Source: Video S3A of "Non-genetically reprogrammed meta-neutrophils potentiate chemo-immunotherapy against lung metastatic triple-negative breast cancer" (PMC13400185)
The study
The authors train neutrophils with interferon gamma ("ultra-NEs"), load them with the drug Abraxane ("meta-NEs"), and test how these cells travel and act in mice.

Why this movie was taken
It belongs to a set filmed in veins under the abdominal skin of living, anaesthetised healthy female BALB/c mice, with or without a local injection of medium conditioned by 4T1 breast cancer cells. This one should be the condition without that medium, with ultra-NEs carrying the far-red dye DiD and no FITC-Abraxane. Cells were given intravenously about 2 h before imaging (two-photon in the results, confocal laser scanning in the methods). Single panel: a magenta band crosses a grey transmitted-light-like image. The paper calls DiD red and does not explain the magenta, so whether it is DiD or another signal is unsure. Scale bar 20 µm; a small printed clock is barely legible, and the frame interval is not stated.

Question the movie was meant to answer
How many infused labelled cells are seen in the vein, and how do they move, in this condition?

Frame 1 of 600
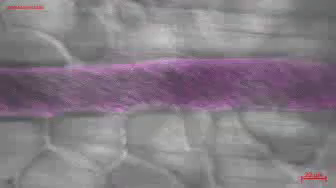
The vessel is a small vein, about 35 µm across by the scale bar, carrying blood through what is probably subcutaneous fat: the large, closely packed polygonal cells beside it, roughly 50 µm wide, look like adipocytes. A thin curved strand meeting its wall could be a collagen fibre, nerve or capillary. In venules generally, red cells stream along the centre while neutrophils are pushed toward the endothelium. There selectins catch them into slow rolling, and chemokine-activated integrins can then arrest them if the tissue is inflamed. Uninflamed mouse skin shows little detectable selectin, yet its dermal venules support some P-selectin rolling (PMC12206477). Infused cells should therefore mostly pass by here, with occasional rolling possible and firm arrest unlikely.

The experiment probes that baseline: whether interferon-gamma-trained neutrophils, infused about 2 h earlier, linger in a healthy vein probably given no tumour-conditioned medium.

The vein is now open and filled, and the fine oblique texture in its lumen probably reflects packed, moving red cells, although one frame cannot prove flow. The fluorescent signal spreads through the lumen and strengthens along the wall, which fits a plasma or vessel-wall signal better than DiD confined to separate cells. A few brighter patches lie along one wall, but none has a clear cell outline, so I cannot yet count any neutrophil as adherent.

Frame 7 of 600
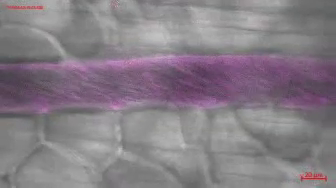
Blood is probably flowing briskly through this vein. The fine oblique streaks in the lumen rearrange in every frame while the neighbouring adipocytes keep their pattern, as expected if red cells travel appreciably during a single scan and are drawn out into slanted lines. That strengthens the earlier reading of moving red cells, although the streak tilt gives no speed or direction without the scan timing.

Two bright patches on one wall stay put, beside the places where adipocyte borders meet the vein, and they move with the tissue when it shifts by a few micrometres near the end, probably with breathing. They are therefore fixed to the wall or its surroundings, not carried by the blood. They could be arrested neutrophils, but endothelial or perivascular cells, or locally concentrated signal, fit as well, and their flickering size shows no clear crawling.

No discrete labelled cell is seen rolling or passing, though a fast free-flowing one could be smeared into the streaks.

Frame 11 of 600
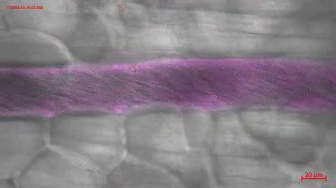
The first clear candidate for an infused ultra-NE passes through the vein without stopping. A single intensely labelled body appears in the lumen at frame 8, with no trace of it in the frames before or after. It lies roughly 10 µm inside the nearer wall and so shows no contact with endothelium in this plane. If it stayed in focus, it left the field within one frame interval, travelling at least about 55 µm. This fits free flow with the red cells far better than selectin rolling, which would normally be slower. Its slanted shape, about 15 by 5 µm, matches the red-cell streaks, so motion during the scan probably stretched it rather than the cell polarising.

Its signal is distinct from the diffuse vessel signal, suggesting that this cell carries DiD and that the diffuse signal is a separate plasma or vessel marker. The persistent wall patches noted earlier share the diffuse signal, so arrested ultra-NEs are now a less likely explanation for them.

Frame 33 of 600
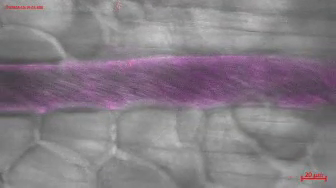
The blood stream now carries several infused ultra-NEs past, none of which stops. Intensely labelled bodies appear at frame 16 (about 18 by 4 µm), at frame 24 (about 31 by 5 µm, cut by the near edge of the field) and at frame 28 (about 12 by 3 µm, with a fainter companion). None is present at the same site in the following frame. All lie near mid-lumen and are drawn out more steeply along the vessel than the frame 8 body, as expected if the central blood runs fastest and smears cells most during the scan. Passage is therefore frequent, with four clear bodies in the first 28 frames.

One feature that my earlier notes passed over is a faint spot, about 5 µm across, on the wall opposite the two bright patches. Its signal resembles the passing cells' more than the diffuse vessel signal. It recurs at the same site and shifts with the tissue by a few micrometres at frame 33, probably with breathing, so it is neither rolling nor visibly crawling. It could be part of an arrested ultra-NE, but its small size and weak signal also fit DiD-bearing debris or autofluorescence. A similar spot persists in the tissue about 40 µm outside the vein, so such signal is not proof of adhesion. The wall patches also stay fixed.

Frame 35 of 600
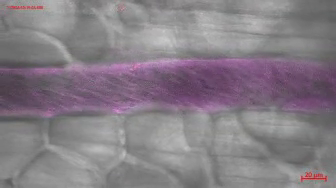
The tissue springs back here while blood keeps passing through the vein. At frame 33 it was briefly displaced, and by frame 34 it has nearly returned: the adipocytes move about 6 µm along the vessel and the strand and tissue opposite only 2-3 µm. Frame 35 adds 1-2 µm. A one-frame excursion fits a breath or a small body movement. The vein's calibre does not clearly change, so there is no sign of constriction or compression. The lumen streaks rearrange again between frames, which fits continuing red-cell flow.

This excursion tests adhesion. The faint spot on the wall and the two patches on the opposite wall keep their places beside the same tissue landmarks, so their apparent travel is neither rolling nor crawling. The similar spot outside the vein also persists, leaving arrested ultra-NE, debris and autofluorescence all possible for the wall spot. No discrete labelled cell enters the lumen in these frames, so the clear passages remain at four.

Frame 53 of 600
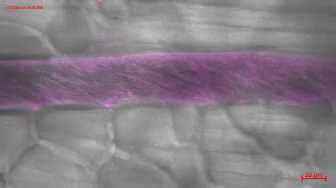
Blood keeps passing through a steadily open vein: the lumen streaks reform at each sampled moment while calibre stays near 35-40 µm. The tissue makes only twitches of 2-3 µm until frame 53, when it jerks along the vessel, again probably from breathing or a body movement. The slide is uneven, about 7-8 µm in the adipocytes, 9 µm at the vein wall and 13 µm at the strand opposite. At frame 33 the unevenness ran the other way, with the adipocytes moving more. A fixed difference between tissue layers would not reverse, so movement during the scan is the likelier cause.

The wall spot and the two patches opposite move with the vein, so they remain fixed to it. The spot dims after the shift, more likely from a focus change than from a cell detaching.

No intensely labelled body crosses in this interval. A blurred, roughly 10 µm patch appears mid-lumen at frame 50 only. It shares the diffuse vessel signal and is weaker than the bodies seen earlier, so a plasma-rich gap between red cells fits at least as well as an ultra-NE. I would not count it.

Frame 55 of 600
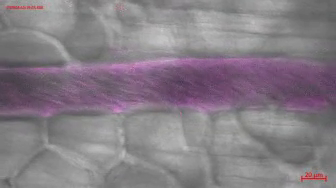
The tissue springs back after its jerk, nearly all of it between frames 53 and 54. The adipocytes return about 7-8 µm to their former place, the strand opposite about 11 µm to within 2 µm of its own, and the vein recovers its sideways shift of about 5 µm. Such a one-frame out-and-back excursion fits a quick breath or twitch and full elastic recoil, and it leaves no lasting displacement.

The vein keeps its calibre and the lumen streaks reform, so blood flow evidently continues. The two wall patches travel with their adipocyte junctions. The wall spot stays faint but is still traceable at its site, which argues against the detachment I considered earlier.

A patch about 30 µm long strengthens along the adipocyte-side wall at the far end of the vessel. It shares the diffuse vessel signal and is too long for one round neutrophil, so a plasma-rich layer or a focus change fits better. No ultra-NE is seen in these frames.

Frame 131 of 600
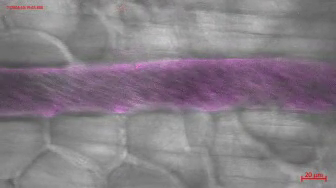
Infused ultra-NEs pass through the vein in a steady trickle. About eleven intensely labelled bodies cross at frames 68, 71, 74 (two), 87, 91, 92, 95 (two), 109 and 116, each seen in a single frame. The largest, at frame 68, measures about 28 by 10 µm and reaches the adipocyte-side wall; it may be a cell pair or one smeared, saturated cell. It leaves no signal there at frame 69, so touching the wall did not become adhesion or slow rolling at that site. Several smaller ones, 6-10 µm long, could be cells clipped by the focal plane or DiD-bearing fragments. The bodies share the slant of the red-cell streaks, so the blood sweeps them along.

At frame 63 the adipocytes jerk about 17 µm along the vessel while the strand opposite does not move at all, and by frame 64 all are back. The movement therefore began partway through one scan, which also explains the uneven earlier slides.

Nothing visibly accumulates afterward, as expected if a healthy endothelium offers few adhesive signals. The faint wall spot is clearer again by frame 131 and has moved only with its tissue, which supports a focus change rather than detachment. The two opposite patches keep their sites.

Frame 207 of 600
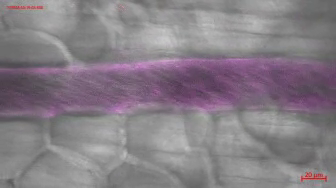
The trickle of infused ultra-NEs continues, with about nine bodies in the vein at frames 165, 172, 178 (two), 189, 192, 193, 194 and 199. Each is gone from its site one frame later. At frame 178 one is drawn out to about 34 by 6 µm near mid-lumen while another nearer the opposite wall is about 19 by 7 µm. Those close to a wall are usually less stretched, such as the 14 by 6 µm body at frame 194 and a compact 8 by 5 µm one at frame 192. That fits cells carried at local blood speed, slower beside the endothelium; rolling would have left the cell nearby in the next frame.

At frame 185 one equally intense body, about 20 by 9 µm, flashes in the tissue some 36 µm outside the vein, level and without the streak slant. A cell crossing a small unseen vessel there could explain it, but so could an artefact, so I leave it out of the count.

No labelled cell stays behind. The faint wall spot recurs through frame 194 at one site but is no longer distinct at frame 207, although the tissue barely moves. Focus drift, fading or detachment could explain this. A faint, roughly 5 µm speck appears mid-lumen at frame 207, too weak to count.

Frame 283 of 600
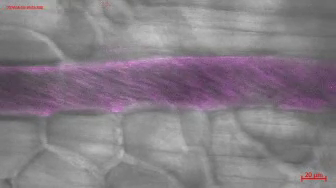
Ultra-NEs keep crossing an unchanged vein at about the same modest rate. Clear bodies appear at frames 216, 226, 242, 272 and 279, none still at its site one frame later, bringing the clear passages to about 29. The one at frame 226, about 14 by 6 µm, lies within a few micrometres of the adipocyte-side wall, and that at frame 279, about 8 by 6 µm and hardly slanted, lies near the opposite wall. These are the places where selectin capture would show, yet neither cell is seen again nearby, so there is no sign of sustained slow rolling. Weak marks at frames 213 and 245 could be out-of-focus cells, fragments or noise, and I would not count them.

The faint wall spot is traceable again about frame 245 at its earlier site but is much weaker than at the start. The spot outside the vein keeps its strength, so general bleaching is not the cause; local focus or dye loss is likelier than detachment.

The wall patch at the second adipocyte junction looks larger at frame 232 and then shrinks back, without moving along the endothelium. At frame 283 the tissue jerks along the vessel, 2-3 µm in the adipocytes and 8-11 µm opposite, again an unevenness best explained by movement during the scan.

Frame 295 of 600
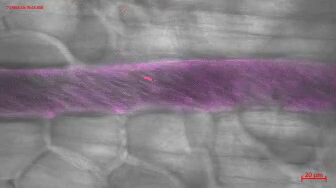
One small, intensely labelled body is the only ultra-NE candidate in these frames. At frame 295 it lies about 12 µm inside the wall opposite the adipocyte patches, apparently clear of the endothelium, and it is absent just before and after. Its slant matches the red-cell streaks, so the blood probably carries it freely. It measures only about 6 to 7 µm by 2 to 3 µm, less than half the length of the frame 8 body, so the focal plane may have clipped a cell's edge; a DiD-bearing fragment is also possible. Counting it, about 30 bodies have now passed.

The patch at the second adipocyte junction swells at frames 287 and 293 but shrinks back between, so this is fluctuation at a fixed site, not cells accumulating. The faint wall spot is hard to separate from the wall signal by frame 295.

The tissue returns to its place by frame 284, about 2 µm in the adipocytes and 6-10 µm opposite, reversing the one-frame jerk as breathing or a twitch would.

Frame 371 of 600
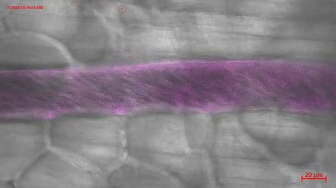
The infused ultra-NEs still do not settle in this vein, and they now pass less often. Only two labelled bodies appear, at frame 309 (about 10 by 4 µm) and frame 332 (about 8 by 4 µm), both near the wall opposite the adipocyte patches. Neither remains at its site one frame later, so neither arrested or visibly rolled there. Two bodies in 76 frames, against about nine in a similar span earlier, shows that cells arrive irregularly; with so few cells this need not mean a change in the blood supply. An arrested cell would persist, and no new one does, which is consistent with an endothelium offering little firm adhesion.

Red-cell streaks keep reforming at steady calibre. The tissue twitches for one frame at a time, by about 5 µm on both sides of the vein at frame 336. At frame 356 the adipocytes move about 6 µm the opposite way while the tissue opposite hardly moves.

The patch at the second adipocyte junction spreads and shrinks again at its fixed site. A diffuse patch about 10 µm inside the adipocyte-side wall, clearest at frame 371, also shows weakly near that site at frames 295 and 358. It shares the vessel signal, so it is probably wall above or below the focal plane, or plasma, not an ultra-NE.

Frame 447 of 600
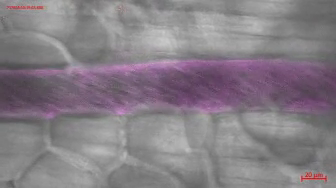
The vein carries a burst of infused ultra-NEs, and still none stops. About eleven labelled bodies cross at frames 380, 383, 389, 390, 391, 413, 414, 415, 419, 435 and 440. The most stretched of all, about 40 by 7 µm near mid-lumen at frame 380, fits a cell in the fastest blood. Frames 389-391 and 413-415 each show one body per frame at different depths across the stream, so these are probably separate cells arriving close together. After only two passages in the previous interval, this clustering suggests uneven mixing in the circulation or chance.

Two bodies reach the wall: one beside the second adipocyte junction at frame 419, about 16 by 5 µm, and one at the opposite wall at frame 440, about 18 by 9 µm. Both have left by the next frame, so wall contact does not lead to arrest, as expected where integrin-activating chemokines are scarce, although these are not measured here.

The diffuse patch inside the adipocyte-side wall, clearest at frame 371, has lost its form by frame 384, so shifting plasma between red cells fits better than wall outside the focal plane. The two junction patches flicker but neither migrate nor gain neighbours. The faint wall spot opposite remains inseparable from the wall signal.

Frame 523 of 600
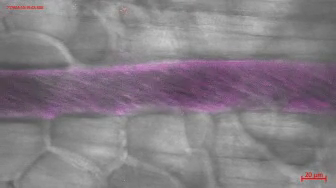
Ultra-NEs keep crossing singly, at frames 457, 463, 485, 503 and 514, each for one frame only. The thin body at frame 514, about 23 by 3 µm and near mid-lumen, is the most stretched. Those at frames 463 and 503, nearer the wall opposite the adipocyte patches, are about 17 by 6 µm and 11 by 6 µm. Again the stretching follows position in the stream, as cells moving with faster central and slower peripheral blood would show. At frame 485 a small body, about 6-10 by 3 µm, lies mid-lumen at the far end, so it may be a whole cell partly in focus or a DiD-bearing fragment.

The central positions at frames 485 and 514 make selectin rolling implausible there, and no labelled cell remains afterward, again fitting an endothelium with little adhesive activity. Passages so far number about 48. The long patch on the adipocyte-side wall near the far end brightens again by frame 523, but it has fluctuated there before, so I would not call it arrest. Calibre and the junction patches stay essentially unchanged.

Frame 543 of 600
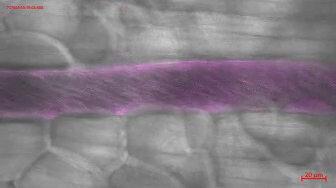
Two more candidate ultra-NEs cross the vein in quick succession, at different depths in the stream. At frame 533 an intensely labelled body about 25 by 5 µm lies mid-lumen, and its shallow slant matches the red-cell streaks, so fast flow probably stretched it during the scan. At frame 536 a compact body, about 10 by 6 µm, lies a few micrometres inside the wall opposite the adipocyte patches. It is rounder and more steeply tilted, as expected for a cell in the slower blood near the endothelium. It is gone by the next frame, so sustained slow rolling at that site is unlikely.

If they were one cell, it would have covered about 95 µm in three frames, below the minimum speed inferred at frame 8, so two cells are likelier. Neither arrested.

The long patch at the far end broadens by frame 543 but shares the vessel signal and has fluctuated there before. About 50 labelled bodies have now passed, roughly a sixth of them small or faint.

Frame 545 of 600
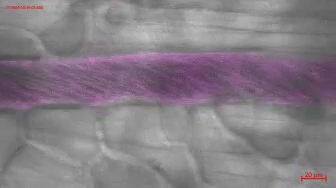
The tissue makes one of its largest lurches while blood keeps moving through the vein. Almost nothing shifts until frame 544. By frame 545 the adipocytes and the vein wall beside them have slid about 18 µm along the vessel and 6 µm sideways, and the strand on the opposite wall about 20-24 µm. This time nearly the whole field moves, unlike the jerk at frame 63 that caught only the adipocyte side, so the displacement probably lasted through most of the scan. The size fits a deep breath or body movement better than a quiet breath. Calibre stays near 36 µm and the lumen streaks reform, so the pull neither visibly compresses the vein nor stalls its flow.

The two junction patches travel with their adipocyte borders but become dimmer and more diffuse, and the long patch at the far end loses its form. Because all three change with the lurch, a shift in focal plane is likelier than detaching cells. No intensely labelled body appears, so the ultra-NE tally is unchanged.

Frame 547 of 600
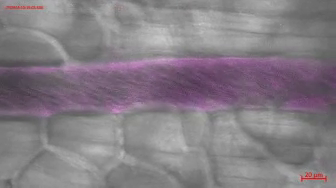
The tissue springs back after its lurch while blood keeps passing through the open vein. Nearly all the slide occurs by frame 546, when every landmark lies within 1-2 µm of its place before the lurch. A small second twitch then carries the tissue 1-2 µm in the same direction as the lurch by frame 547. The net return along the vessel is about 16-18 µm on both sides, so this is probably elastic recoil of the skin and fat as a whole after a deep breath or body movement.

The two junction patches sharpen again at the same adipocyte borders, and the long patch at the far end reappears on its wall. Their return supports the earlier focus-shift explanation and argues that the pull dislodged no attached cell. The lumen streaks reform at unchanged calibre, so flow evidently continues. No intensely labelled body appears, leaving the tally at about 50 passages.

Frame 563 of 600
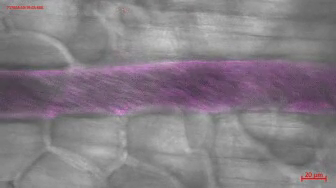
The vein and its surroundings settle after the recoil, and blood keeps flowing without any infused ultra-NE visibly stopping. The adipocytes, wall and strand return the 1-3 µm of the small second twitch at frame 548 and then hold still close to their places before the lurch. The pull was therefore fully reversed. Calibre is unchanged and red-cell streaks reform at each sampled moment, so the lurch left no visible stall or constriction.

The patch at the second adipocyte junction swells to roughly 8 µm at frame 555 and shrinks by frame 558 at the same site. Signal along the opposite wall also brightens and fades in patches. Both share the diffuse vessel signal, so shifting plasma at the wall fits better than cells arriving and leaving.

A tiny speck with a more DiD-like signal appears within the long far-end patch at frame 563. It is too small and weak to count. No intensely labelled body crosses from frame 548 to 563, so the tally stays at about 50.

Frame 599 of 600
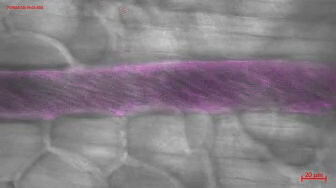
The vein carries three more infused ultra-NE candidates past, and once more none stops. At frame 564 an intensely labelled body, about 17 by 5 µm, lies in the lumen near the far end. At frame 590 a thin, broken one about 16 by 3 µm lies nearer the wall opposite the adipocyte patches. At frame 593 a body roughly 22-26 by 5 µm lies near mid-lumen, its nearest edge about 9 µm or more inside that same wall. Each is gone one frame later, and all slant with the red-cell streaks, so fast flow probably stretched them during the scan. With no endothelial contact in this plane, rolling is unlikely.

Calibre holds steady, and the tissue makes only a one-frame twitch of about 4-5 µm at frame 590. The patch at the second adipocyte junction broadens around frame 593 and shrinks back, without a cell remaining.

By frame 599 about 53 labelled bodies have passed, with no proven adhesion. That fits an endothelium showing few adhesive signals, though the faint wall spot, now lost in the wall signal, stays unresolved.

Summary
The vein carries blood past adipocytes, and infused ultra-NEs travel with the red cells instead of stopping. Red-cell streaks reform throughout, and calibre stays near 35-40 µm. Over all 600 frames about 54 intensely labelled bodies cross the lumen, none still at its site in an adjacent frame. They come irregularly: none from frame 29 to 67, two from 296 to 371, eleven from 372 to 447. Their slant shows how they move. Red-cell streaks are drawn out most in mid-lumen and least beside the walls, as in normal vessel flow, and the labelled bodies follow the same pattern. Cells near the endothelium are therefore probably slower because the blood there is slower, without needing adhesion.

In venules generally, selectins slow neutrophils and activated integrins arrest them when endothelium is inflamed. E- and P-selectin are reported as absent from resting endothelium (PMC9025114), though uninflamed mouse skin venules support some P-selectin rolling (PMC12206477). The lack of accumulation fits few such signals here, although none was measured. The tissue jerks for about one frame at 33, 53, 63, 283, 336, 356, 545 and 590, probably from breathing or body movement, and returns each time. At frame 63 only the adipocyte side moves, so uneven slides probably reflect motion during the scan rather than sliding tissue layers. The frame interval is unknown, so these times cannot be converted to seconds.

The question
The movie answers this fairly well. About 54 labelled bodies pass in 600 frames, eight of them small enough to be clipped cells or fragments; out-of-focus cells would add to the count. All are seen for one frame, and at several mid-field positions (71, 463, 533, 593) a cell staying in focus must have moved at least 110 µm before the next frame. Bodies touching or nearly touching a wall (68, 194, 226, 419, 440) also leave at once. Free flow is thus the rule; contact shorter than a frame cannot be excluded. No firm adhesion or crawling is proven, but a faint wall spot is unresolved: it fades after about frame 200 while a similar spot outside the vein stays steady.

The companion movies help. One shows similar single-frame passages, some with a second label, as DiD cells carrying FITC-Abraxane would. Two others show round labelled cells moving slowly from frame to frame, with some fixed at the wall. They are probably the conditioned-medium pair, which makes this the unstimulated, drug-free condition, but assignment rests on these patterns and frame intervals may differ.

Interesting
1. Two wall patches persist where adipocyte borders meet the vein, flickering without migrating. The second dims by about a quarter over the movie, against about a tenth for the lumen. Capillaries often run between adipocytes, so these could be tributary mouths delivering plasma; perivascular cells are an alternative. Confidence is low. A z-stack with CD31, pericyte and plasma labels would test this.

2. A long patch on the adipocyte-side wall swells to a dome by frame 543 and is thinner at 599. It could be a changing plasma-rich layer or inflow from a side branch, which might alter how often neutrophils meet endothelium. Confidence is low to moderate, because focus also changes. Fast line scans with separate plasma and red-cell labels could map local flow.

3. A small spot resembling the cell signal persists in tissue about 40 µm outside the vein. It could be an emigrated ultra-NE, a resident macrophage holding transferred dye, or autofluorescence. Confidence in its persistence is high, in its identity low. Imaging before infusion, spectral separation, and staining for donor and macrophage markers would distinguish these.

4. At frame 185 a body about 20 by 9 µm flashes for one frame in tissue some 36 µm outside the vein. It could be an ultra-NE crossing an unseen small vessel, or an artefact. Confidence is low. A deeper stack with a vessel label would show whether a vessel runs there.

